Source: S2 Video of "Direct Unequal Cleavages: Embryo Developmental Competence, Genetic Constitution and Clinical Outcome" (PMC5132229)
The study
A retrospective analysis of human IVF embryos cultured in time-lapse incubators (EmbryoScope). The authors annotate the timing and pattern of the early cleavage divisions, the number of daughter blastomeres and nuclei, and relate these to later development, chromosomes and clinical outcome. Only cells with visible nuclei were counted as blastomeres; bodies without one were called fragments.

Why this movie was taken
It is one of three example embryos. A single two-pronuclear embryo is filmed in its culture well (label "Well 12"), in one panel. There is no stain or fluorescent marker: grey-scale transmitted light, red LED (635 nm). The system recorded every 10 min in seven focal planes; the movie may not keep every time point. Culture was at 37°C, 5.8% CO2, 5% O2, with a medium change on day 3. The printed clock runs from 1.1 h to 137.2 h; its zero point is not stated. No scale bar.

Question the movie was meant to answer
How does each blastomere of this embryo divide, and where do its descendants end up later in development?

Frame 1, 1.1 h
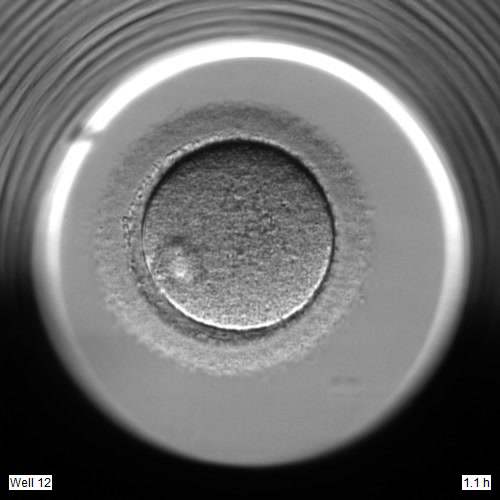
This is a newly fertilised human egg, a single large cell that must build an embryo from the stores laid down in the oocyte. Its granular, evenly textured cytoplasm carries the mitochondria, maternal RNA and proteins expected to drive the first cleavages, since in human embryos the major genome activation comes around the four- to eight-cell stage. Around it lies the zona pellucida, a thick glycoprotein coat that holds the blastomeres together; the narrow perivitelline space is widest along one flank, where it contains granular material.

Normally sperm entry completes meiosis II, a second polar body is released, two pronuclei form and meet, and a bipolar spindle divides the zygote in two. In human zygotes the sperm usually brings the centrioles, so errors can produce three or more cells at once. The movie will test how each cell divides and whether its descendants join the blastocyst or are left out.

For now the cell is undivided and round, with no distinct pronuclei, so it is probably still finishing meiosis or has just done so, if the clock starts near insemination. A pale patch near the cortex could be a polar body lying over the egg, a sperm-entry or injection site, or a local clearing of organelles; one frame cannot decide.

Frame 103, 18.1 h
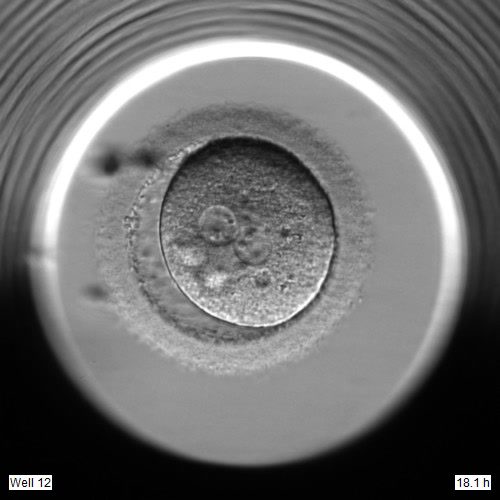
The egg has become a two-pronuclear zygote: sperm and egg chromosomes have each been enclosed in a nuclear envelope and now lie side by side, awaiting mitosis. A pronucleus first becomes recognisable beside the persistent pale patch at about 9 h, already with small precursor bodies inside. Two are crowded together by 12.4 h, and they are larger and sharper by 18.1 h, containing dark nucleolar precursor bodies. Pronuclei generally swell by nuclear import while replicating their DNA; in other zygotes, a sperm-centrosome microtubule aster and dynein bring them together. Parental identity cannot be told here.

The zygote has also contracted and become slightly oval, widening the perivitelline space mainly on the flank nearer the pronuclei. Cortical actomyosin tension and fluid loss are probable causes.

The pale patch has outlasted pronuclear formation and now has a second beside it, favouring out-of-focus polar bodies over an injection mark, though organelle-poor cytoplasm remains possible. A small round inclusion near the pronuclei is probably a vacuole. Cleavage has not begun.

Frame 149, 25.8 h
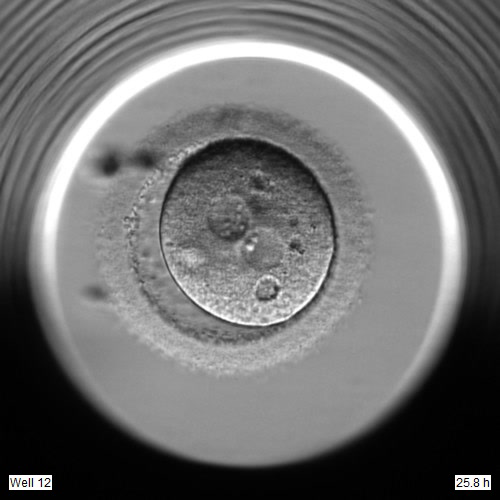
The zygote is still in pronuclear interphase, probably late S phase or G2, as it prepares two separate genomes for one mitosis. Both pronuclei stay intact, swell modestly and shift together slightly toward the cell centre, consistent with continued import and microtubule-dependent centring.

Their nucleolar precursor bodies are polarised toward the shared interface, tightly in the pronucleus nearer the inclusion and more loosely in its partner, where several remain spread over the facing half. In other human zygotes, centrosomes, microtubules and dynein gather chromatin and these bodies there, bringing the parental chromosomes close before envelope breakdown; poor clustering raises segregation errors. Chromosomes cannot be seen here, so the uneven pattern predicts nothing by itself.

The second pale patch fades after about 22 h, weakening the polar-body reading and favouring shifting organelle-poor cytoplasm. The inclusion now has a sharp rim and granular contents, so my vacuole label is doubtful: an overlying polar body, a refractile body or a micronucleus are alternatives.

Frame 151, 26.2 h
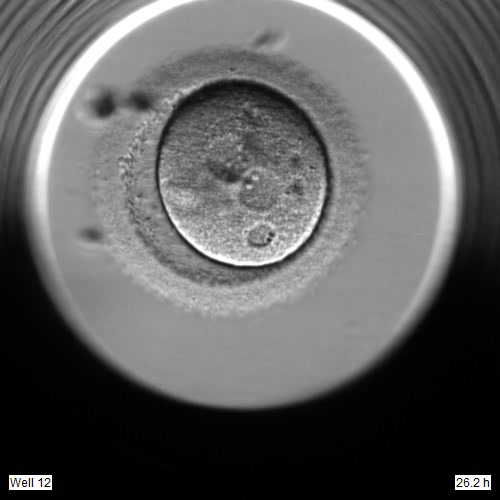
The zygote still has pronuclei, but it may be at the threshold of mitosis. The whole well has shifted in view, probably because the dish was moved; measured against the cell, both pronuclei are essentially where they were, and the cell's size and oval shape are unchanged.

The pronucleus farther from the inclusion has lost much of its crisp outline within 0.4 h. Its nucleolar precursor bodies are still visible near the shared interface, and its partner keeps a clear rim and its tight cluster. Early envelope breakdown would do this, since the envelope can go before the contents disperse. The two envelopes usually break down close together, however, and the focal level seems to have changed, so tilting or a slight roll of the egg could also blur one of them. This frame does not decide between the two.

The inclusion persists, now smoother inside with a few dark granules along one edge. A changed focal level could explain this too, so it does not settle whether the inclusion is a polar body, vacuole or micronucleus.

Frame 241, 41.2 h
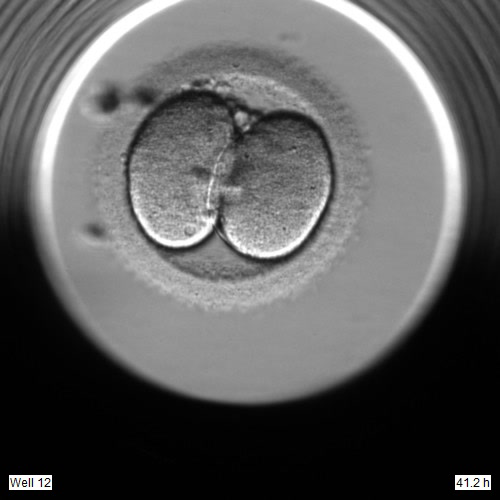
The zygote has completed its first mitosis and divided directly into two blastomeres of similar size. Both pronuclei had disappeared by 26.9 h, so envelope breakdown had released the parental chromosomes for spindle assembly. The cell was still undivided at about 28.9 h and a furrow had split it in two by 29.2 h, with no third large cell visible. A little over two hours from envelope breakdown to cleavage, and two even daughters, fit a bipolar spindle driving actomyosin cytokinesis, but do not show that chromosomes segregated correctly.

The daughters then slid and pressed together over a broader contact, and small membrane-bound bodies, probably fragments shed at the cleft as the furrow closed, lie between them. Faint rounded nuclear areas, clearest in one daughter from about 31 h to 39 h, indicate interphase; they are no longer distinct at 41.2 h, so mitotic entry is possible, but neither cell is furrowing.

The pale patch now straddles the cell boundary, which revives the overlying polar-body reading over the organelle-poor cytoplasm I favoured. The inclusion outlasted pronuclear breakdown, weakening the micronucleus idea; a similar body now lies in one blastomere.

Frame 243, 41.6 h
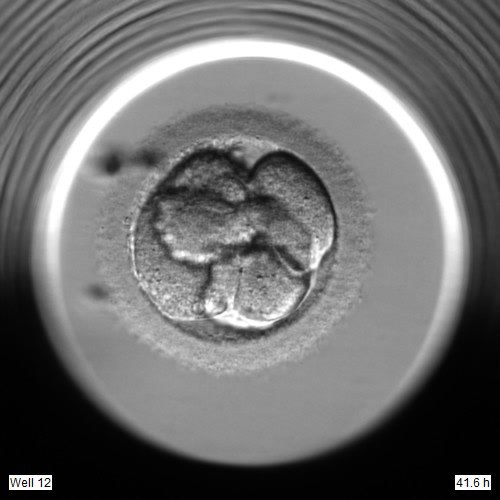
Both blastomeres have entered cytokinesis almost together, and at least one appears to be dividing abnormally. Within 0.4 h the two smooth ovals have given way to roughly five or six lobes, with deep clefts cutting into both former cells and a ruffled, irregular margin across the middle of the embryo. The fading of the nuclei at 41.2 h therefore probably did mark mitotic entry.

Two ordinary bipolar divisions should give four cells. Extra lobes would fit a multipolar spindle placing several furrows at once, but transient cortical blebbing, overlapping cells at different depths or anucleate fragments could look the same. The dish has also moved, and any roll would alter the overlap but could not by itself create these clefts. No nuclei are distinct, so blastomeres cannot yet be counted or assigned to a parent.

The two-cell stage lasted about 12.4 h, typical of human embryos, so a shortened cycle is not the likely cause. Small round bodies persist near the inclusion's earlier site, their identity unresolved.

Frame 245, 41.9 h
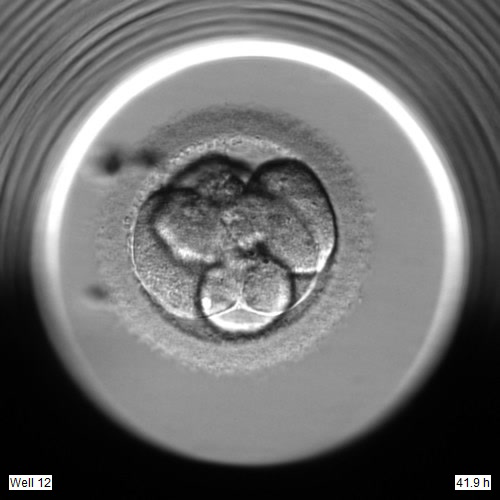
The embryo is finishing cytokinesis, and its lobes are resolving into discrete, smooth-edged cells. The ruffled margin across the middle has largely smoothed out, as expected when furrows finish closing and the cortex relaxes. The upper lobes have drawn inward from the zona, so the perivitelline space is wider there.

The clearest new feature is a compact, smooth round cell body beside the zona, smaller than the large lobes. The outlines of two neighbours show through it, meeting in a cusp, so it overlies them at another depth rather than being split by a furrow. It probably rounded up from the lobes that were there 0.3 h ago, although a cell rolling into view could contribute.

About six lobes persist with firmer borders, which weakens transient blebbing and keeps multipolar division of one or both parents in play. No nuclei have clearly re-formed, so the small round body could be a blastomere or a large anucleate fragment, and its parent remains uncertain.

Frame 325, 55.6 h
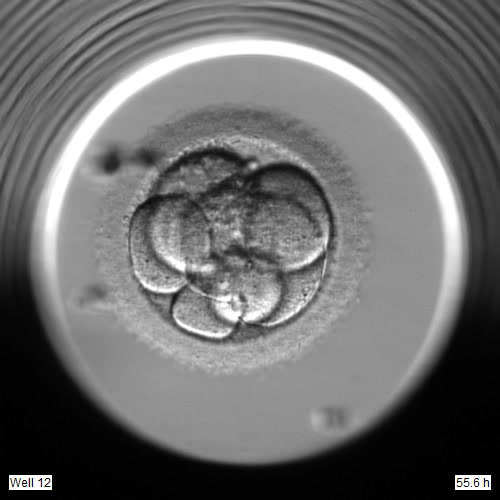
The embryo has completed a long interphase and begun another round of cleavage, and its second division can now be counted: five blastomeres, one more than two bipolar divisions give. By 43.3 h the lobes had relaxed into five large smooth cells, three nearer the viewer and two larger ones behind, with granular fragments left against the upper zona. All three nearer cells show nuclei: clustered nucleolar bodies in the upper left cell at 43.3–47 h, a round nucleus in the lower cell by about 49–53 h, and nucleolar dots in the right-hand cell near 52 h. The two deeper cells show only faint rings.

Each nearer cell is only about 40–50% of the zygote's width, where equal quarters would be near 63%, while the deeper pair look clearly larger. This fits one parent splitting into three and the other into two, as expected of a tripolar mitosis, which is common in the first three human cleavages and scatters chromosomes unequally (PMC5575028). The spindle was not seen, and the dividing parent is inferred from size.

The lower nucleated cell then furrowed into two at 54.9–55.3 h, about 13 h after its birth, so it could re-enter mitosis. By 55.6 h the deeper left cell had been replaced by smaller cells. The upper left round cell keeps its outline, and the cells at the right have changed less.

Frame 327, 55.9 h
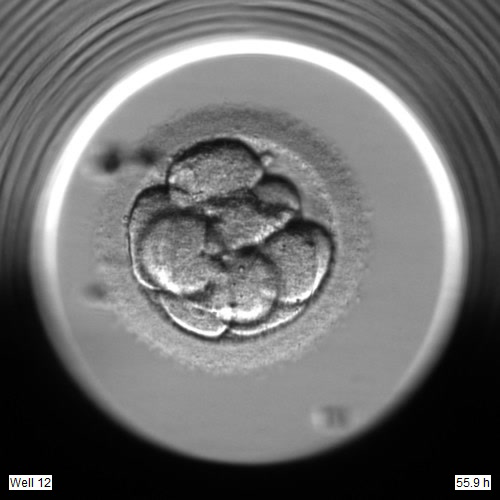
The cleavage wave has now reached the right side of the embryo, where at least one large blastomere appears to be in cytokinesis. Within 0.3 h, its broad, smooth outline has given way to a small lobe near the zona, an angular wedge pointing into the embryo's centre and a rounded cell below. A deep notch now separates this lower cell from the other two, as expected where an actomyosin ring pulls the cortex inward, and perivitelline space has opened beside the notch. The right-hand cells I described as changing less were therefore probably lagging slightly rather than arrested.

Three bodies could mean a tripolar division, but the lobe and wedge may be one ruffled daughter, or one may have been hidden beneath its neighbour. The top cell has become rounder and more sharply bounded, while the lower left cell has flattened along the zona, so neighbours are also shifting. About eight or nine outlines overlap without distinct nuclei, leaving blastomere number and parentage unresolved.

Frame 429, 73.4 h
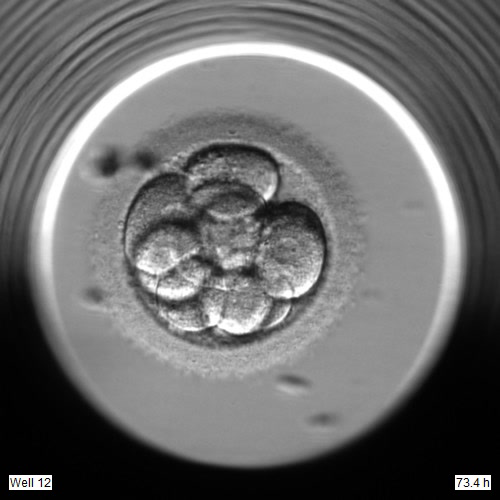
The embryo has finished this cleavage wave and settled into interphase as an uncompacted group of about nine to eleven overlapping cells or large bodies. By 58.9 h the small right-hand lobe and wedge were no longer distinct, leaving a widened gap with fine granular material beside the zona. The three bodies I considered a possible tripolar division therefore probably included a transient, ruffled cortex, although cell shifting could hide a daughter.

Between 61.6 and 64.3 h, an oblique boundary appeared across the broad left-hand cell, and two rounded cells occupied its place thereafter. This is probably the large round nucleated cell that sat out the wave at 55 h, now dividing some 8 h after its neighbours, though one cell might have emerged from beneath the other.

From 67.6 h the arrangement barely changed. The right-hand blastomere now shows a faint rounded nuclear area with dark, probably nucleolar, granules, and a left-hand cell shows a fainter one, supporting interphase. Their rounded outlines and deep clefts indicate that strong junctional adhesion and cortical tension have not yet compacted the embryo.

The lower left daughter of the cell that divided near 55 h can be followed by its outline against the zona, beside a persistent notch, and has not divided since. It probably comes from the three-way division; the other cells cannot be assigned.

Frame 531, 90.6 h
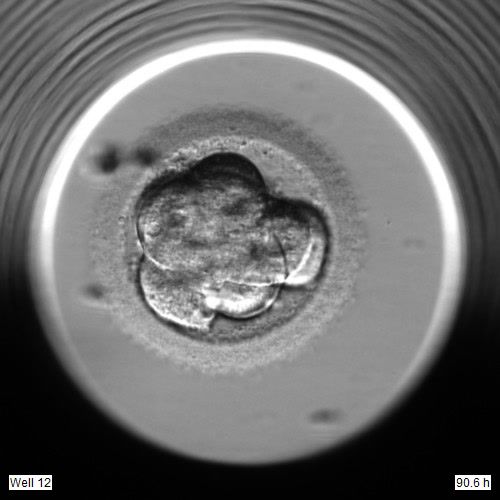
The embryo is compacting, but only partially, after a further set of divisions. At about 77 h the top cell was replaced within 20 min by a smaller cell and a round neighbour beneath it, and by 77.9 h the broad upper-left cell had also given way to smaller bodies, leaving angular fragments near the zona. The central cells then pressed together, and by 84.9 h they formed a mass with few readable internal boundaries. In other mammalian embryos, E-cadherin adhesion and cortical actomyosin tension flatten cells together this way. The loss of outlines reflects close contact, not cell fusion, and hides further divisions.

Several large cells remain outside this mass, separated by clefts. The top cell and left flank have since broadened their contacts with it, so recruitment may be continuing, while the right-hand and lower cells still bulge out. The right-hand cell showed a nucleus repeatedly until 87.5 h without an obvious division, so it is a true blastomere that may be delayed or arrested; the nucleus is no longer distinct now. The lower cell keeps the position and outline of the lower left daughter born near 55 h and has not visibly divided in 35 h.

That makes it probable that at least one descendant of the three-way division is failing to join compaction. Late compaction is an alternative, and the right-hand cell's descent cannot be traced through this overlap.

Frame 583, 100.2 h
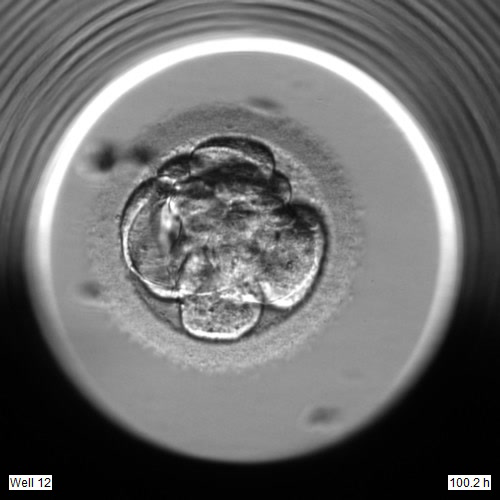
The embryo is moving past partial compaction and is probably starting to cavitate while several cells stay outside its main mass. By 95.6 h small rounded, clear-centred bodies had appeared in the left half of the mass, and by 98.6 h sharp curved interfaces ran through this region. At 100.2 h a smooth, less granular pocket lies under a thin outer rim on that flank. In mammalian embryos, outer cells pump sodium and draw water behind tight junctions, first opening small fluid spaces; an intracellular vacuole or overlapping smooth cell could look similar, so the pocket must persist and enlarge to confirm a blastocoel.

The lower cell stays granular and sharply bounded as it shifts along the zona. The top cell has become more distinct and now lies flattened there, so my suggestion that it was being recruited looks wrong. The right-hand cell still bulges, though its border with the mass is harder to trace, leaving late incorporation possible. Exclusion alone does not show that these cells are chromosomally abnormal.

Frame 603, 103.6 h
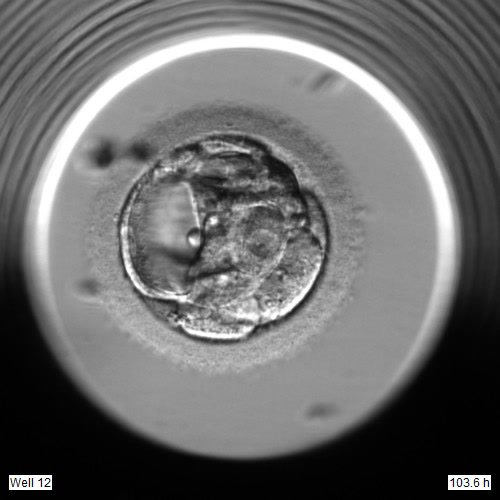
The embryo is now pumping fluid into a cavity, so the pocket I flagged at 100.2 h is very probably an early blastocoel. It has persisted and widened steadily toward the centre without collapsing, bounded outside by a thin rim, presumably trophectoderm, and inside by a sharp, bowed face of granular cells. In other mammalian embryos, Na⁺/K⁺-ATPase draws water inward behind tight junctions, and the resulting pressure stretches the outer layer. A small refractile sphere has stayed on the inner face since about 101.2 h, perhaps a bleb, fluid vesicle or fragment.

The swelling mass now fills most of the perivitelline space and presses its neighbours against the zona. The lower cell is squeezed into a shallow crescent, and the top cell is thinner and hard to separate from the mass. A curved border now separates the right-hand cell from the mass, making the late incorporation I left open less likely. From about 101 h this cell repeatedly showed a round nucleus with dark, probably nucleolar, spots, so it is an intact blastomere in interphase rather than a fragment; it has not visibly divided and stays several times larger than the cells lining the cavity, as a delayed or arrested cell would. Within the mass, a rounded outline contains a possible nucleus, but it is too early to identify an inner cell mass.

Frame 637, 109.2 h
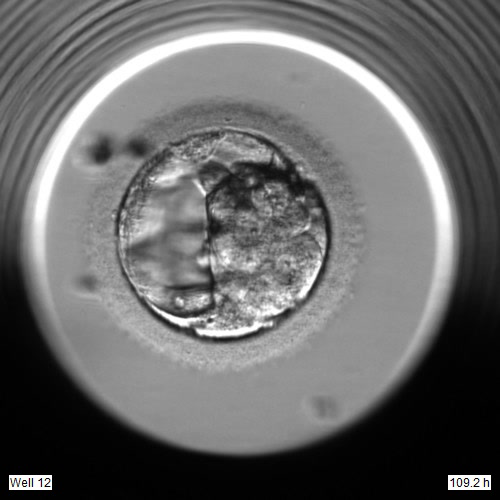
The blastocyst has lost some cavity volume and then refilled it. By about 105 h the cavity had narrowed and a rounded interface divided it. It was narrowest near 106.2 h, then widened to nearly half of the embryo, with its inner face now almost straight. The steady growth I described at 103.6 h was therefore only a phase. A brief leak through immature tight junctions or contraction of the outer cells could explain the dip, though the embryo's outer width hardly changed, so rotation of an irregular cavity could mimic part of it. The recovery, during which the whole embryo began to widen slightly, implies that sodium-driven water transport and the epithelial seal are working.

Angular boundaries now mark thin cells above the cavity, probably stretching trophectoderm; the excluded top cell can no longer be told apart from them, so it may have joined or be hidden.

The swelling has closed the deep notch beside the right-hand cell and pressed the embryo against the zona, which has not clearly thinned. That cell keeps a curved border and the lower cell remains a peripheral crescent, so contact need not mean integration. The granular half may mix inner cell mass with excluded cells.

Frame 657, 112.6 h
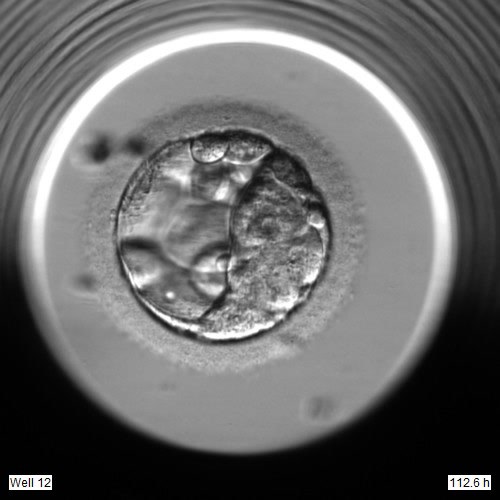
The blastocyst kept pumping fluid until 112.2 h and has just contracted slightly. Its cavity grew to more than half of the embryo, pushing the granular mass toward the right flank, while the whole embryo widened by about 5% without a visible dip. Sodium-driven transport was therefore outpacing leakage, and the cavity gained room mostly by compressing and reshaping cells.

Between 112.2 and 112.6 h the outer width dropped by about 3.5%, roughly a tenth of the volume. The outline pulled away from the zona at the upper right, and new curved interfaces cross the lower cavity as outer cells bulge inward. This is most simply a weak contraction of the kind seen in other blastocysts, usually defined as under 20% of volume (PMC10546075); brief leakage or outer-cell actomyosin tension could start it, and the movie reports neither. The small sphere on the mass's face has enlarged into a clear, rounded body, probably a bleb or fluid vesicle.

Two rounded bodies now sit side by side under the upper zona. They are probably trophectoderm cells rounding up as stretch is released, but they could be daughters of a division, although no furrow was seen, or the formerly excluded top cell reappearing. Dark cells wedged between mass and zona at the upper right, and the right-hand cell's persistent border, suggest that the inner cell mass is only part of this granular region.

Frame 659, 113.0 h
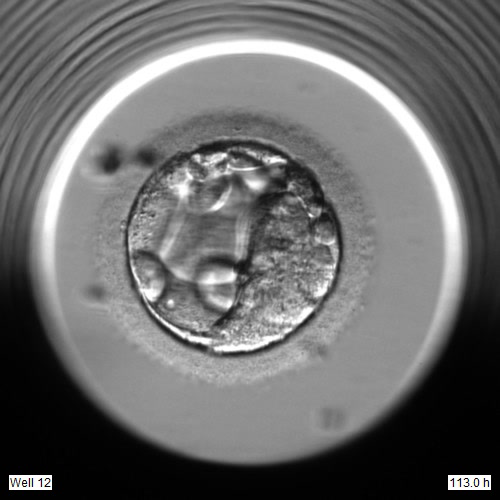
The blastocyst holds the slightly reduced size it reached at 112.6 h: its outer width is unchanged within 1%, so the contraction has stopped but refilling has not yet begun. The cavity remains open and about as wide as 0.4 h ago, so the epithelial seal and sodium-driven fluid transport are not failing outright. Its face with the granular mass has changed mainly from nearly straight to curved and oblique.

The curved interfaces in the lower cavity now close into two smoother, rounded outlines, one against the zona and one near the mass, probably outer cells bulging inward as stretch eases, or fluid-filled blebs. The pair of rounded bodies under the upper zona has given way to smaller, angular ones. Continued reshaping of the slackened trophectoderm could do this, but the dish has moved, and internal landmarks shifted slightly against the zona, so a small roll or altered focus may contribute. The pair therefore supports neither recent division nor the top cell's return.

Along the right flank, small bodies remain between mass and zona, but the right-hand cell's border is less clear, so its exclusion cannot be confirmed here.

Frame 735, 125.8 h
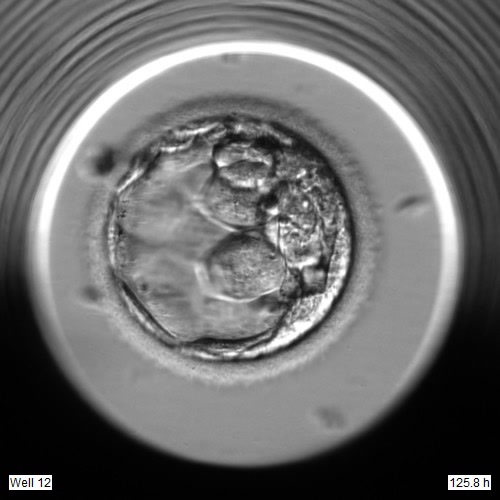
The blastocyst has gone through repeated contractions and refillings and then become an expanded blastocyst. After slow recovery it pulled in within 20–60 min at about 117, 119–120, 122–123 and 124.5 h, each time by some 3–6% in width, with partial refilling between. The granular mass broke into rounded bodies, and the cavity was smallest and most subdivided near 121.3 h. Outer-cell contraction or junction leakage probably drives these cycles. From about 124.5 h expansion was fast and uninterrupted: the embryo is now about 15% wider than at 113.0 h, and the zona has thinned. Sodium-driven transport and the seal must therefore have recovered. In other blastocysts, repeated collapse goes with lower euploidy rates (PMC10546075).

Contraction also exposed cells outside the epithelium. At 117.0–117.3 h, and again at 122.8–123.1 h, a rounded cell bulged beyond the smooth edge of the retracting mass, at the earlier right-hand cell's site, with a cleft between them, and a granular crescent lay outside the lower wall where the excluded lower cell had been. This strengthens the exclusion case I could not confirm at 113.0 h. Similar excluded cells in other embryos had lost many chromosomes, as tripolar mitosis predicts (PMC5575028); chromosomes are not seen here.

Stretched trophectoderm lines the left wall, but two large round bodies project into the cavity. The lower one has shown a round nucleus since about 124 h, so it is a true cell, either a loosely adhering inner cell or a trapped, slow-dividing blastomere; no compact inner cell mass is evident.

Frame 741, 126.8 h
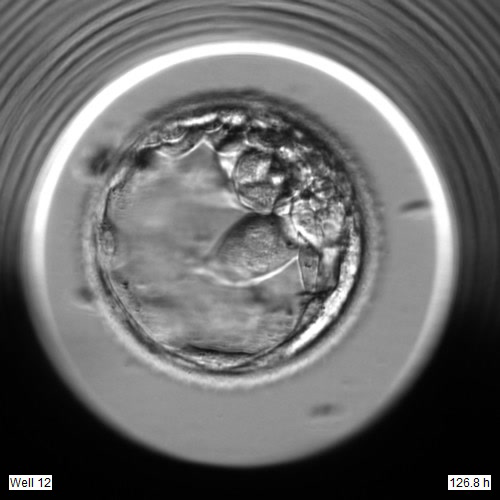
The blastocyst is still expanding quickly. It has widened by roughly 9% in an hour while the zona thins further, so fluid entry is clearly outpacing leakage and the outer epithelium is under growing tension. The larger round body projecting into the cavity has been drawn into a pointed, lens-like shape, and at 126.5 h its round nucleus with a dark, probably nucleolar, centre was still visible, so it remains in interphase. Its stretching suggests it is anchored to neighbours, perhaps as trophectoderm seen partly face-on, which weakens my picture of a loose or trapped blastomere.

Small cells along the lower right wall have lengthened into straight-sided plates, and the granular crescent outside them has thinned but remains separate, so expansion flattens the excluded material without visibly integrating it. The upper body now looks narrower, with two compartments, but no division was seen. Rounded cells cluster at the right; whether they are inner cell mass or abnormal descendants remains unclear.

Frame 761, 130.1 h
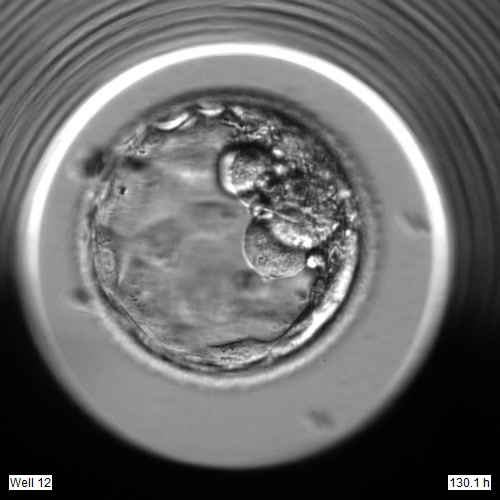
The blastocyst has contracted twice and only just regained its size, ending about 1% wider than 3.3 h ago. Its width peaked at 127.1 h, fell about 9% by 127.8 h, roughly a quarter of its volume, partly recovered, dipped by another 4% at 129.5 h and refilled by 130.1 h. The outline drew in on all sides and the zona thickened again, so this is real shrinkage rather than a roll. Brief junctional leakage or trophectoderm contraction could start it, perhaps because stretch had risen so fast; the quick refilling shows that pumping and the seal recovered.

The large cell in the cavity lost its pointed shape during the first contraction, rounding by 127.8 h and drawing back toward the granular cells. Its point was therefore probably drawn out by tension across the expanding cavity and relaxed when that tension fell. Fine strands ran from its cavity side until about 128.8 h and are no longer evident, so it may also have released a tether while keeping contact with the mass. That weakens my reading of it as trophectoderm seen face-on and makes a loosely attached blastomere more likely again. It has not visibly divided.

The neighbouring cells have gathered into a denser mass with fewer readable borders, its rounded lower edge overlapping the large cell. This could be a forming inner cell mass, but degenerating cells or overlap could look similar. The granular crescent persists outside the thin lower-right wall, so exclusion there still holds.

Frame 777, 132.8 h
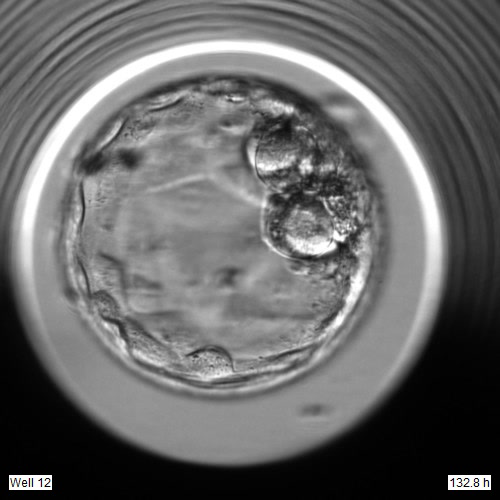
The blastocyst is inflating again, widening by roughly 10% in 2.7 h while the zona thins, with no contraction as large as those at 127–130 h. Fluid transport is outpacing leakage and stretching the trophectoderm. Along the lower wall, one cell progressively domes into the cavity by 132.8 h; this could be mitotic rounding or local detachment, but no furrow is visible.

The granular mass has drawn toward the right wall and now reads as two rounded units with a dark cleft between them. That weakens my suggestion of a forming inner cell mass, which would be expected to cohere. The large cell now rims a dense round body, probably by overlap, though engulfment is possible. A small sphere beside it changes and fades, perhaps a bleb or fragment.

Fine lines again run from the large cell across the cavity, so its tether may not have been released; face-on trophectoderm borders are an alternative. The excluded lower-right crescent is thinner but still outside the wall.

